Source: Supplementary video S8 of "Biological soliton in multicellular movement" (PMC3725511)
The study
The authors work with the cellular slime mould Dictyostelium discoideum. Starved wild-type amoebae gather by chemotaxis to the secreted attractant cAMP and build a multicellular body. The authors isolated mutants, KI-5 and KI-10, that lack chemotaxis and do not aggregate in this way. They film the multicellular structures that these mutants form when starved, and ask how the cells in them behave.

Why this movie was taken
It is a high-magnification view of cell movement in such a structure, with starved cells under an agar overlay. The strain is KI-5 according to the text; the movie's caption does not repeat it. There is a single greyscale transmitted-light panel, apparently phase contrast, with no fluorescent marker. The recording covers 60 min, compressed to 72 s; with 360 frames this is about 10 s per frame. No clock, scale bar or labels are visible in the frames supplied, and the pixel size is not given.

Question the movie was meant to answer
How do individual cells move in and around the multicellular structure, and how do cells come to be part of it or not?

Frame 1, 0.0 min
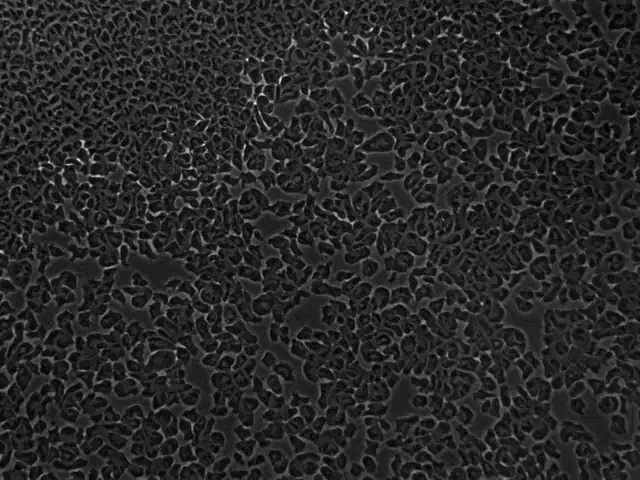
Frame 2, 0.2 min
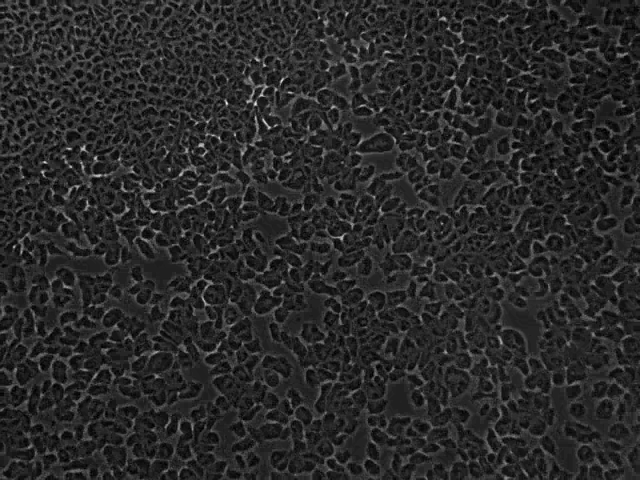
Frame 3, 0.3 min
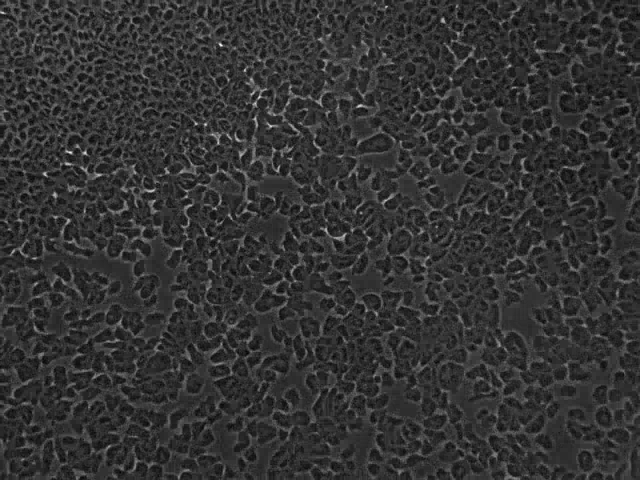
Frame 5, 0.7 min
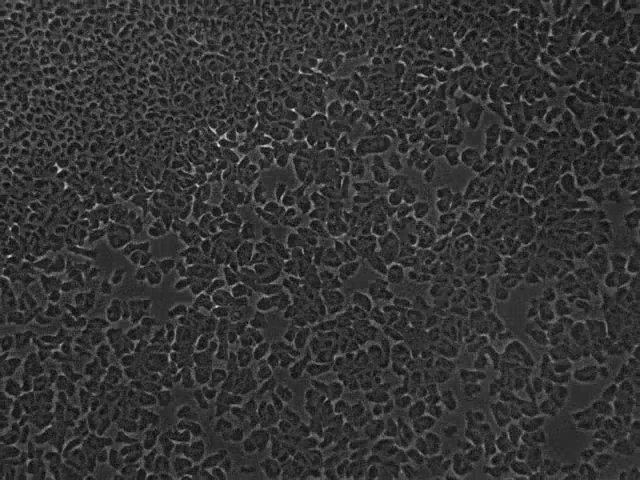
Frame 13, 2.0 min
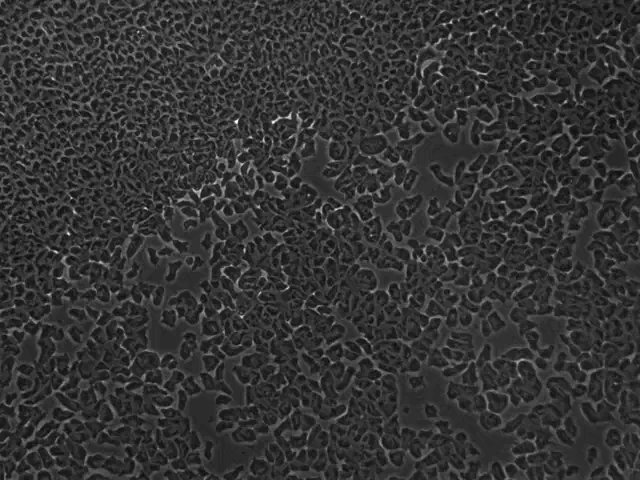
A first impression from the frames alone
The band does not restore the sheet it crossed: the loose state behind it differs from the loose state ahead. Frames: ahead of the front, irregular amoebae form a nearly continuous network with concave gaps that open and close within a minute or two. Behind the rear, amoebae are rounder and individually outlined, and the bare ground persists and widens. Cells end up in clumps, cords and single-file chains, and for the last 25 min the original sheet does not return. Established: in other work on this mutant, cells are taken in and released by the band (PMC7213982). Inference: passage may change adhesion or polarity, or the band may carry away more cells than it leaves. Either would give the ground a memory and could affect whether a second band can cross it. Ageing during starvation and a change of focus are alternatives.

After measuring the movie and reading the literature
Travelling cell band leaves patchy, thinner cell carpet
In the one close-up movie, two of the three image quarters seen before a travelling band of slime-mould amoebae arrived were left thinner and clumped for the last 25 minutes, and the third was not; fewer cells and general slowing can account for this, and a lasting change in the cells or the ground was not tested.

KI-5 amoebae cannot chemotax, yet once starved they form dense bands that sweep across a loose carpet of the same cells. The first reader saw that in S8 the carpet behind the band does not resemble the carpet ahead.

What is missing comes first. No uncrossed ground of equal age was filmed, cells cannot be balanced across a whole band in this field, and cells before and after could not be compared at equal density. Cause is therefore untested, and this is one band in one movie.

The difference itself is there, but patchy. Of three quadrants seen before the front arrived, two thin: the lower right goes from about 5% bare to about 50%, the lower left from about 5% to 25-36%. The upper right stays nearly covered. Gaps of equal size last about four times longer by median. Detected cell bodies fall by 23-35% in the frame and by half in the lower right, on a relative count whose bias is uncertain. Clumps and files appear; rounding was judged by eye.

Clearing begins in step with the rear, which ties its onset to the band. But cells then go on slowing, equally in the covered upper right, and contrast goes on fading. That looks like ageing or the overlay, and slowing alone would prolong gaps.

Clumps and files need no special effect of passage. They occur among dispersed cells in S14 (Fig 5a), although those cells came from bands, and sparsely seeded cells of this mutant cluster and split (PMC13710842). I read the wake as a drop below confluence plus slowing. Altered adhesion or polarity stays possible and untested.

Other evidence is weak or contrary. In S9 gaps clearly increase after passage in 3 of 6 strips, one is marginal, one unchanged and one not fairly testable; a late easing follows clock time, so recovery is not shown. S10 counts are unstable but not lower after passage. The paper's tally has entry and exit nearly equal. On the right of S9 a second band crosses ground that a first had left, so a loosened carpet does not stop a band; its speed and width there were not compared.

The paper says that released cells return to random motion. Fig 3a prints bare ground at 30 and 35 min without comment and stops there. The nearest work, PMC7213982, describes the same joining and leaving. What remains is a modest before/after comparison of one patch. An uncrossed control and a cell count across a whole band would decide it.

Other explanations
1. Ageing, drying or light damage under the overlay (25% as main cause; likely contributory). For: contrast and speed keep falling after the rear has gone, also where ground stays covered. Against: clearing starts in step with the rear, upper left at about 25 min, lower right at about 37 min. No control.
2. Passage changes adhesion or polarity, a true memory (about 10%). For: gaps of equal size last longer. Against: slowing alone would lengthen them; the earlier KI-cell study plots motion before entry and after exit and its text describes motion outside the band as one persistent random walk (PMC7213982). Untested here: S14 cells also came from bands, so S14 cannot exclude it.
3. False bare ground from focus or compression (<5%). Contrast changes, but the threshold is frame-normalised and gaps are plainly empty by eye.
Compatible with all: filming stops about 25 min after the rear, too early to say the sheet never returns. In S9 a second band does cross ground a first had left about an hour before (right side; 1 of 1 case; checks-frame sheet superseded by 22, 37; S9 overview is); its speed and width over that ground were not compared.

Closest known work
Nearest: PMC7213982 (opened in passages). Same KI mutant; an ordered dense band crosses a disordered low-density background, cells join at the front and leave at the rear, motion before entry and after exit plotted. Left as new: a before/after comparison of bare ground, gap lifetime and clumping on one patch, in one movie. Its Fig 2d was not viewed, only its caption and text. PMC13710842 (opened in passages): successive KI bands cross a low-density gas; sparsely seeded cells form clusters with fusion and fission, the state seen behind the band; no before/after comparison in the passages read. PMC3725511 (source, opened): release at the rear and chains in dispersed cells.

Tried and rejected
Contrast alone as a bare-ground measure: it halves during filming, so a frame-normalised threshold was used. First cell detector put false cells in gaps; the masked one is relative only. S10 RFP counts before/after: threshold-dependent, and not lower after passage (at the lowest threshold x450-750 4.0 and 3.2 before, 8.5 to 4.0 after), which speaks weakly against net loss. S11 texture: no change, but sensitivity to thinning not shown. Debris specks as a focus test: compression noise. Automatic front tracking in S8: failed. S9 'recovery after passage': withdrawn, since it follows clock time, not passage. Searches for a depleted wake: nothing closer.

